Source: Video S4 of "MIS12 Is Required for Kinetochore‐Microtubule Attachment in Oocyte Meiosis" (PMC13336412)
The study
The authors delete Mis12 in mouse oocytes with a ZP3-Cre conditional knockout and examine meiotic maturation. They inject mRNAs for kinetochore proteins into the deleted oocytes to test what each contributes.

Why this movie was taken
It belongs to a test of supplying extra NDC80, an outer kinetochore protein that binds microtubules. It shows one live Mis12-deleted oocyte injected with Ndc80 mRNA; a Mis12-deleted oocyte without it is in a separate movie. EGFP-MAP4 (green) labels microtubules and H2B-mCherry (magenta) labels chromosomes. Oocytes were held in IBMX after injection, then washed into M2 medium for imaging. Single panel, confocal, 15 z-slices 3 µm apart (how they are displayed is not stated), one frame every 10 min; the printed clock runs from 0 to about 15 h. The scale bar is unlabelled in the movie; the matching figure gives 20 µm.

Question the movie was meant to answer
How do the chromosomes and spindle behave over time in a Mis12-deleted oocyte supplied with extra Ndc80?

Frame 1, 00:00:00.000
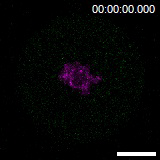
This is a fully grown mouse oocyte at the start of meiosis I, before it has built a spindle. IBMX keeps cAMP high and holds such oocytes in prophase; washing it out lets CDK1 activate, the nuclear envelope break down and chromosomes condense. With no centrioles, mouse oocytes normally assemble microtubules from many organizing centres into a ball around the chromosomes, then stretch it into a bipolar spindle. Kinetochores couple bivalents to these microtubules, and the oocyte later segregates homologues and extrudes a polar body.

MIS12 normally links the inner kinetochore to NDC80, the main microtubule-binding complex, so its loss should weaken that coupling. In mouse oocytes, kinetochore-bound NDC80 also helps spindle bipolarity by recruiting PRC1. The experiment asks what spindle and chromosomes do when extra NDC80 is supplied without MIS12.

Here the H2B-labelled chromatin is one irregular, centrally placed cluster about 20 µm across, with two lobes projecting from it and no separate chromosomes resolved. A dimmer, rounded interior probably marks the nucleolus. EGFP-MAP4 is faint and dispersed through the cytoplasm, with no aster or microtubule ball. The oocyte is therefore probably close to nuclear envelope breakdown, but with no envelope marker I cannot say which side of it.

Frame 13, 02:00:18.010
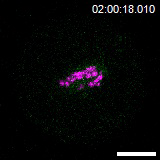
The oocyte has resumed meiosis I: its chromatin has condensed into chromosomes, and microtubules are beginning to gather around them. Between about 30 and 50 min the whole chromatin cluster shifted about 9 µm sideways while the oocyte's outline stayed still, so the nucleus or its contents moved inside the cell. The chromatin also brightened and drew into clumps by 1 h. The ring around the probable nucleolus, visible from the start, had shrunk by 1 h and was gone by 1 h 10 min, as expected when CDK1 activity disperses the nucleolus. Nuclear envelope breakdown therefore probably fell between about 40 and 70 min, placing the first frame before it.

By about 1 h 30 min, faint EGFP-MAP4 has collected beside the chromosomes. It now lies around and inside an arc of compact bodies, probably bivalents, about 22 µm long. This fits early microtubule assembly, which in mouse oocytes is driven by Ran-GTP around chromatin and by acentriolar organizing centres, so it need not depend on kinetochores. The arc may be chromosomes spread over a young microtubule mass. No poles are visible, so any effect of extra NDC80 remains untested.

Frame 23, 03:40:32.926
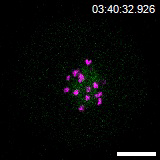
The oocyte has enlarged its microtubule mass and spread its condensed chromosomes over it, but has neither organized two poles nor aligned the chromosomes. Between 2 h and about 3 h 10 min, the crowded arc opened into separate compact bodies, supporting the earlier idea of chromosomes lying on a young microtubule mass. They then reshuffled slowly within a region now about 26 by 21 µm. I can distinguish about a dozen bodies, probably bivalents; a mouse oocyte has 20, so others may overlap or lie outside the displayed depth.

EGFP-MAP4 forms a weak, diffuse mass among them, with several chromosomes at its edge. In normal oocytes, growing microtubules and chromosome-arm motors push bivalents outward before they gather into a belt, so this spreading need not involve kinetochore attachment. At roughly 2.5 h after probable envelope breakdown, lack of bipolarity could still be normal. Continued scatter would be more telling, suggesting that extra NDC80 does not replace the missing MIS12 linkage.

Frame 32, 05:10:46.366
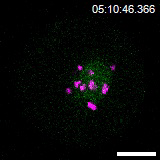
The oocyte keeps adding microtubules, and its rounded mass is just beginning to lengthen, but its chromosomes have not yet gathered into a belt. EGFP-MAP4 has become denser. The mass stays nearly round, roughly 27 by 24 µm, until about 5 h, and now measures about 30 by 21 µm, still without focused poles. Microtubule assembly therefore continues without MIS12, as expected if chromatin and acentriolar organizing centres drive it.

The chromosomes keep changing neighbours, moving several micrometres over tens of minutes. Some stay inside the mass, while others sit at or just beyond its edge. Their range remains roughly 20 to 25 µm, with no lasting convergence. Motors on chromosome arms or microtubule growth could produce this motion, so it does not prove kinetochore attachment. Only about nine bodies are distinct now, and the larger ones probably include overlapping bivalents.

This is not clearly late. About 4 h has passed since probable envelope breakdown; control mouse oocytes in another study took 3.4 ± 1.3 h to become stably bipolar (PMC7253481), and the control oocyte filmed for this study also still has scattered chromosomes at this time. Scatter here therefore says little about whether extra NDC80 works.

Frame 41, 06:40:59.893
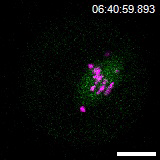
The oocyte has stretched its microtubule mass into a bipolar-like spindle and gathered most of its chromosomes across the middle. A loose belt formed by 5 h 20 min with microtubules already on both sides of it, tightened by 5 h 40 min, broadened, then gathered again by about 6 h 20 min. EGFP-MAP4 now forms a barrel at least 30 µm long, with broad, unfocused ends. These steps are not late: the control oocyte formed its belt by about 5 h 40 min, though a much tighter one. In the Mis12-deleted oocyte filmed without Ndc80 mRNA, chromosomes are still scattered over a rounded mass at this time.

Several central bodies are stretched along the spindle axis, as expected if opposing microtubules pull on bivalents, though overlapping chromosomes could look similar. Reconstituted human CENP-T binds NDC80 directly (PMC5241120), so extra NDC80 may reach kinetochores without MIS12. This movie alone cannot show that it caused the alignment.

Alignment is incomplete. About three bodies lie off the belt, including one beyond a spindle end, and such outliers persisted throughout, suggesting that some attachments are missing or unstable. Homologues have not visibly separated. Since about 6 h the spindle has also moved roughly 5 to 7 µm toward the cortex while the oocyte's outline stays put, so migration has probably begun.

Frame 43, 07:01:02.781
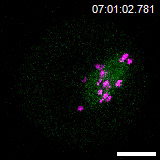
The oocyte keeps its bipolar-like spindle, but its chromosomes are not held in a stable metaphase belt, whereas the control oocyte holds a tight one at this time. The central group loosens into separate clumps, and one bivalent-sized body now sits several micrometres to one side. Two or three bodies gather at one spindle end. Some probably entered from another depth, since fainter bodies lay there before, so I cannot say they left the belt. Their clustering fits mono-oriented attachment or minus-end-directed transport. It is not anaphase: most chromosomes remain central, with no matching movement to the other pole.

The whole spindle shifts another 2 to 4 µm toward the oocyte's edge, yet the chromosome beyond its other end stays nearly still, suggesting that it is not firmly attached. The oocyte's outline does not move with the spindle, so this continues the migration, which is actin-driven in normal meiosis I.

With extra NDC80, alignment so far is partial and unstable.

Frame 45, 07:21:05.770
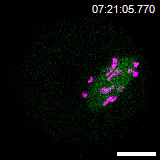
The oocyte keeps its bipolar-like spindle, about 33 µm long, but still cannot hold its chromosomes at the equator. They briefly form a more continuous column at 7 h 11 min, then separate into two loose groups with a gap of several micrometres. Three elongated chromatin bodies lie roughly along the spindle axis. This fits bivalents under opposing kinetochore pulls, though overlapping chromosomes could look alike. The gap is not convincing anaphase, since the groups are unequal, no homologue pair visibly parts, and the cluster at the cortex-facing spindle end persists.

The outlying chromosome at the other end travels about 7 µm and now lies beside the spindle's flank. This weakens my earlier suggestion that it was not firmly attached, although chromosome-arm motors or flow could also carry it.

The spindle shifts a few micrometres further toward the cortex while the oocyte's outline stays in place, so migration is continuing. With extra NDC80, bipolarity is thus maintained better than alignment.

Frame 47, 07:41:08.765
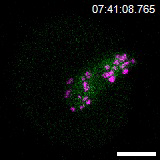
The oocyte has almost certainly entered anaphase I. At 7 h 31 min most chromosomes were still mid-spindle, but within the next 10 min they split into two groups centred roughly 20 µm apart, leaving a nearly chromosome-free midzone of EGFP-MAP4. The spindle has lengthened to about 40 µm and narrowed. More, smaller bodies now resolve, about ten per group, as expected if separase has cut arm cohesin and freed homologues. Such two-way movement does not prove working kinetochore attachments: the uninjected Mis12-deleted oocyte also parted into two groups from a scattered state, and in mouse eggs kinetochore-free DNA beads can still move poleward, though to one pole (PMC2664963).

Segregation looks ragged. Each group is strung out along the axis, with bright clumps trailing on the cortex-facing side, possibly unseparated bivalents. Off-belt chromosomes remained just before the split, so the checkpoint did not hold anaphase for them. The control oocyte kept its belt until about 10 h 20 min, whereas the uninjected Mis12-deleted oocyte split at about 7 h. Early anaphase therefore accompanies Mis12 deletion with or without extra NDC80, as expected if the checkpoint is weak, perhaps because KNL1 is also lost. Unequal inheritance is possible, but these counts cannot show it.

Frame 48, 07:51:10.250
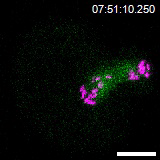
The oocyte carries anaphase I forward and has probably begun to push out a polar body. The main chromosome groups are now about 30 µm apart and more compact, with EGFP-MAP4 concentrated in a denser, slightly bent midzone between them. This fits anaphase B, in which sliding of overlapping microtubules drives the poles apart. The cortex-facing group advances about 12 µm, past the oocyte's former edge, with faint cytoplasm around it. The inner group moves roughly 4 to 5 µm the same way, so elongation is combined with a shift of the whole apparatus.

Segregation remains uneven. Several small bodies lag behind the inner group, one about 15 µm into the midzone, probably from weak or merotelic attachments. A fainter clump also trails the cortex-facing group. The bright clumps I suspected were unseparated bivalents no longer stand out as laggards, so that suggestion is weaker. Whether the laggards will rejoin a group is unclear.

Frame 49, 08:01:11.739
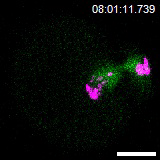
The oocyte has begun cytokinesis, pinching off the polar body. The continuous EGFP-MAP4 midzone has split into two masses joined by a thin bridge close to the cortex-facing chromosomes, with dark notches on both flanks. This fits a contractile actomyosin ring, activated by RhoA, squeezing the midzone into a midbody; no membrane marker shows the furrow itself. The chromosome groups remain just under 30 µm apart, so spindle elongation has largely stopped as constriction takes over.

Both groups have packed together. The clump trailing the cortex-facing group has joined it, so that delay resolved. On the oocyte side, several faint bodies still trail toward the midzone, and the foremost has barely moved. It lies about 7 µm to the oocyte side of the bridge, so it will probably stay in the egg, whether or not that is its correct destination. Dividing does not require the added NDC80, because the uninjected Mis12-deleted oocyte was also pinching off a polar body by about 7 h 20 min. What this oocyte shows is that division proceeds despite uneven segregation.

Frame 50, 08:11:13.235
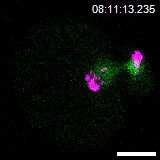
The oocyte carries cytokinesis further and starts to dismantle its anaphase spindle. EGFP-MAP4 nearly disappears at the neck between the two masses, which fits the ring compressing the midzone toward a midbody, though it does not show that the cells have separated. On the oocyte side the microtubules become sparser, while those in the forming polar body stay dense and compact. The chromosome groups are now about 26 µm apart, slightly closer than before, so poleward elongation has ended.

The polar-body chromosomes swing several micrometres sideways and draw into a tapered mass, probably because the microtubules no longer hold them in line with the oocyte's group as the polar body rounds up.

The oocyte gathers most of its trailing chromosomes back into its main group. The foremost laggard, now a short rod, closes from about 12 to 8 µm and moves away from the neck. This supports its staying in the egg and suggests delayed rather than failed movement, although cytoplasmic flow could also carry it.

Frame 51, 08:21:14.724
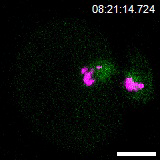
The oocyte has probably severed most microtubule links with the forming polar body, as the neck no longer shows a continuous EGFP-MAP4 bridge. Membrane closure remains unproven, because a thin midbody could be too faint to detect. The polar-body chromosomes travel about 12 µm across their compartment and turn, so that their tapered end now points outward, while the dense microtubules around them thin out. Loss of spindle tethering would free this mass to be carried by cytoplasmic flow or by rotation of the polar body as it rounds up.

On the egg side, the microtubules contract into a rounded remnant between the chromosomes and the neck. This could supply material for the meiosis II spindle, but no new poles are visible. The main chromosomes pack more tightly, taking in another trailing body, and shift about 3 µm inward. The foremost laggard moves with them, but stays roughly 8 µm from the group's centre. Its catching up has therefore stalled, weakening my suggestion of merely delayed movement.

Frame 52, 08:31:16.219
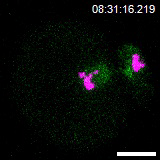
The egg and its polar body now behave as largely uncoupled compartments, which fits completed or nearly completed cytokinesis. The polar-body chromosomes move about 11 µm and turn again, while the egg's chromosomes shift only 2 to 3 µm the opposite way, so drift of the whole oocyte cannot explain it. No EGFP-MAP4 bridge reappears. The polar body's microtubules redistribute with its chromosomes and now lie mainly on their egg-facing side, so cytoplasmic flow or rotation of the polar body could be carrying both.

In the egg, the foremost laggard has nearly closed the gap to an arm of the main group, roughly 7 µm from its centre, so my note that its catching up had stalled was premature. The group remains ragged, with another lobe projecting from it. Its chromatin stays compact, as expected when oocytes pass from meiosis I to II without an interphase. Its microtubules remain a rounded, slightly sparser remnant without two poles, so no meiosis II spindle is evident yet.

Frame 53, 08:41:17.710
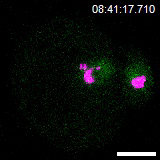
The polar body's contents keep turning independently of the egg's. Its chromosomes travel about 10 µm and pack into a compact block, while its microtubules move from their egg-facing side to trail behind them. Chromosomes and microtubules thus shift round together by about a quarter turn, which favours rotation of the polar body or its cytoplasm over the chromosomes being pulled through it. The dense EGFP-MAP4 patch beside them has also dispersed, probably as leftover spindle microtubules depolymerize.

In the egg, the chromosomes, laggard and microtubule remnant all shift 2 to 3 µm together, so this is probably drift or rotation of the whole egg. The laggard is no nearer: it remains 6 to 7 µm from the main group's centre, with a small gap beside its faint arm, so its near-joining has not become a merger. The projecting lobe now resolves as two small bodies, slightly detached. The remnant still has no poles, and nothing yet draws these stragglers into a meiosis II array.

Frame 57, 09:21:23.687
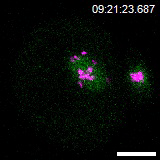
The egg goes straight into building a meiosis II spindle, without its chromosomes decondensing into a nucleus. Little changes for 10 min. Then the packed chromosome group loosens into smaller bodies, and the rounded microtubule remnant beside it gives way to an oblique EGFP-MAP4 mass about 22 µm long or slightly more. Microtubules now lie on both sides of the central chromosomes, giving a bipolar-like array with broad, unfocused ends. This need not depend on MIS12 or on added NDC80: in mouse eggs meiosis II spindles become bipolar without NDC80 (PMC7253481), and the uninjected Mis12-deleted oocyte also built one, by about 8 h 30 min. Leftover microtubules may be partly reused.

The chromosomes are poorly gathered. A core sits mid-array, while about five small bodies lie 6 to 12 µm away, some beyond the microtubules. I can no longer identify the original laggard among them. This fits weak attachments, but early assembly also spreads chromosomes, and some may have entered from another depth.

The polar body's chromatin fades, then returns compact, so it probably left and re-entered the displayed depth as the body turned.

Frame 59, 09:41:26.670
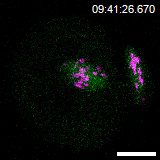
The egg elongates its new meiosis II spindle modestly and draws its chromosomes into a loose, ragged belt, repeating the partial alignment of meiosis I. The EGFP-MAP4 array reaches about 26 µm and tilts slightly, still with broad, unfocused ends. The packed core first loosens, then spreads across the array as a band about 14 µm long, while most of the bodies at the far end move nearer to it or merge with it. This fits early congression by kinetochore or chromosome-arm forces. About three bodies remain toward the polar body and one fainter one at the opposite end, so alignment is incomplete, but it is too early to call this failure.

The polar body also unpacks its chromosomes. Its compact block becomes a strung-out row about 19 µm long with separate pieces, and microtubules now extend along it. It probably keeps enough M-phase activity to reorganize microtubules, although rotation or flattening could contribute. With no clear poles or two-way separation, I would not call this division.

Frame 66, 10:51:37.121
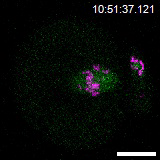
The egg has kept its meiosis II spindle bipolar-like for more than an hour, but is aligning its chromosomes only slowly and incompletely. The array stays about 24 to 26 µm long with broad ends, rotates until its axis points toward the polar body, and moves about 6 µm that way, probably drawn by cortical actin-driven flow, although rotation of the egg could contribute. The chromosomes first scatter again, outlining an open ring at 10 h 01 min, then gather into a belt about 14 µm long. Its narrowing is clearest in the last 10 min, so it may not be stable. Two bodies lie off the belt toward the polar body and a faint one toward the other end. Incomplete attachment without MIS12 would fit, despite extra NDC80.

The polar body's chromosome row lengthens to about 24 µm by 10 h 01 min, then gives way to a shorter cluster, now an arc around sparse microtubules. This transient stretching supports my earlier reading that it was not dividing, though rotation may foreshorten it or hide chromosomes.

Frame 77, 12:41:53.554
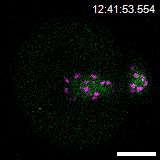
The egg loses the belt it had begun to form in meiosis II, and its chromosomes scatter along and beyond the spindle. The belt holds for about 20 min, broadens by 11 h 31 min, then breaks up, first toward the polar body and later toward the egg interior. By 12 h 21 min separate small bodies span about 30 µm, one of them beyond the microtubules on the polar-body side; they now span about 25 µm, with several past the inner edge. Extra NDC80 is therefore not giving durable alignment; weak, detaching kinetochore attachments without MIS12 would fit. The uninjected Mis12-deleted oocyte spreads its chromosomes along its meiosis II spindle in the same hours. This is not convincing anaphase II, since the loss is gradual and no two matched groups form. Some bodies could be single chromatids, but I cannot tell. EGFP-MAP4 looks sparser and its ends less defined, suggesting a weakening spindle, though bleaching or depth could contribute.

The polar body's chromosomes briefly appear as two clusters, then return to a ring about 9 µm wide around microtubules. This again argues against division there; rotation of a ring could produce both views.

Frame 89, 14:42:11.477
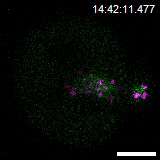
The egg keeps a meiosis II microtubule array for two more hours without holding its chromosomes at an equator. A short bright column forms across the array at 13 h 42 min but has dispersed 20 min later. Small bodies then spread about 28 µm, again past both ends of the microtubules. Attachments that form but do not last would fit, suggesting transient gathering rather than durable alignment despite extra NDC80. Some bodies may be single chromatids from early cohesion loss, which this marker cannot show. No anaphase II occurs, as expected for an unfertilized egg held by EMI2.

EGFP-MAP4 stays fairly dense until about 13 h 40 min, so my note of a weakening spindle was premature. It is fainter now, as are many egg chromosomes, while polar-body chromatin stays bright; depth may therefore contribute.

The polar body's chromosomes separate into groups up to about 20 µm apart, reappear as one arc, then as a 7 µm cluster with microtubules, again showing no lasting division.

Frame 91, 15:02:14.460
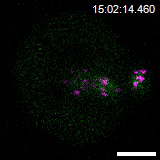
The egg ends the recording still unable to gather its chromosomes at a meiosis II equator. They remain spread over about 30 µm along a faint EGFP-MAP4 array without clear poles. The brightest bodies form two clumps across its cortex-facing half, but most others stay scattered toward the interior. One small body remains several micrometres beyond the cortex-facing end throughout, as expected if it lacks a working attachment. There is no anaphase II. The polar body's chromosomes pack together, then open into a row about 10 µm long beside microtubules, which again looks like rearrangement or rotation rather than division.

Overall, this Mis12-deleted oocyte with extra NDC80 built a bipolar-like spindle, aligned its chromosomes partially, passed raggedly through anaphase I and extruded a polar body, but never held a stable meiosis II belt. Against the Mis12-deleted oocyte filmed without Ndc80 mRNA, the clearest gain is the partial belt of meiosis I. Early anaphase, polar body extrusion and meiosis II scatter occurred in both. NDC80 loaded through CENP-T could explain the partial alignment, but single oocytes cannot establish it, and faint, depth-limited signal leaves the final chromosome count uncertain.

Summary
A mouse oocyte builds its meiotic spindle without centrioles, and kinetochores couple chromosomes to it. MIS12 normally links NDC80 to the inner kinetochore. In this Mis12-deleted oocyte with extra NDC80, the nuclear envelope probably broke down between about 40 and 70 min. Microtubules had collected around the condensed chromosomes by about 1 h 30 min, and formed a rounded mass until about 5 h. The mass then lengthened, and a loose chromosome belt formed by 5 h 20 min with microtubules on both sides; the bipolar-like spindle was clear by 6 h 40 min and migrating toward the cortex, though several chromosomes stayed off the belt. The oocyte entered anaphase I between 7 h 31 and 7 h 41 min, with lagging chromosomes, and began pinching off a polar body by about 8 h. The neck lost its visible microtubule bridge by 8 h 21 min. The egg built a meiosis II array by 9 h 21 min without re-forming a nucleus. A partial belt at 10 h 51 min dispersed, and chromosomes remained scattered at 15 h.

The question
With extra Ndc80, this Mis12-deleted oocyte formed a bipolar-like spindle and a loose belt at about the same time as the control oocyte (belt by about 5 h 40 min), but its belt was wider, left several chromosomes out and did not last. The Mis12-deleted oocyte filmed without Ndc80 mRNA for the same figure formed no belt before anaphase, so partial meiosis I alignment is the clearest difference. Anaphase at about 7 h, polar body extrusion and scattered meiosis II chromosomes occurred without extra NDC80 too, so they cannot be credited to it. Nor can spindle lengthening alone, since another uninjected Mis12-deleted oocyte lengthened its spindle without aligning chromosomes. The clearest frames are 5 h 20 min to 6 h 40 min for partial alignment, 7 h 41 to 7 h 51 min for anaphase, and 10 h 51 min to 15 h 02 min for the failed meiosis II alignment. The answer stays partial: it rests on single oocytes without a kinetochore marker or complete counts, and a second oocyte listed as Ndc80-injected formed no belt and divided at about 6 h 30 min.

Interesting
1. Anaphase I began while chromosomes remained off the belt, about 3 h before the control oocyte's (about 10 h 30 min) and close to the uninjected Mis12-deleted oocytes' (about 7 and 8 h). Extra NDC80 thus did not restore a normal delay here. The checkpoint may be weak, perhaps because KNL1 is also lost. The timing is firm for these few oocytes; the cause is uncertain. Imaging MAD2 and securin, with and without an MPS1 inhibitor, would test it.

2. Alignment was less durable in meiosis II than in meiosis I. Sister kinetochores may attach less well, NDC80 may have declined, or chromatids may have separated early. The scatter is clear, though depth limits counting; the cause is a guess. Centromere counts in chromosome spreads, staged NDC80 staining and cold-stable microtubule assays would distinguish these.

3. The polar body's chromosomes and microtubules kept rearranging for about six hours without lasting division. Polar bodies of the control and uninjected oocytes also rearranged, so this is probably not specific to extra NDC80. It may reflect residual M-phase activity, but rotation could explain much of it. I am moderately sure of the rearrangement and unsure of its cause. A CDK1 activity sensor, a membrane marker and finer z-sampling would help; low-dose nocodazole would test for microtubule forces.

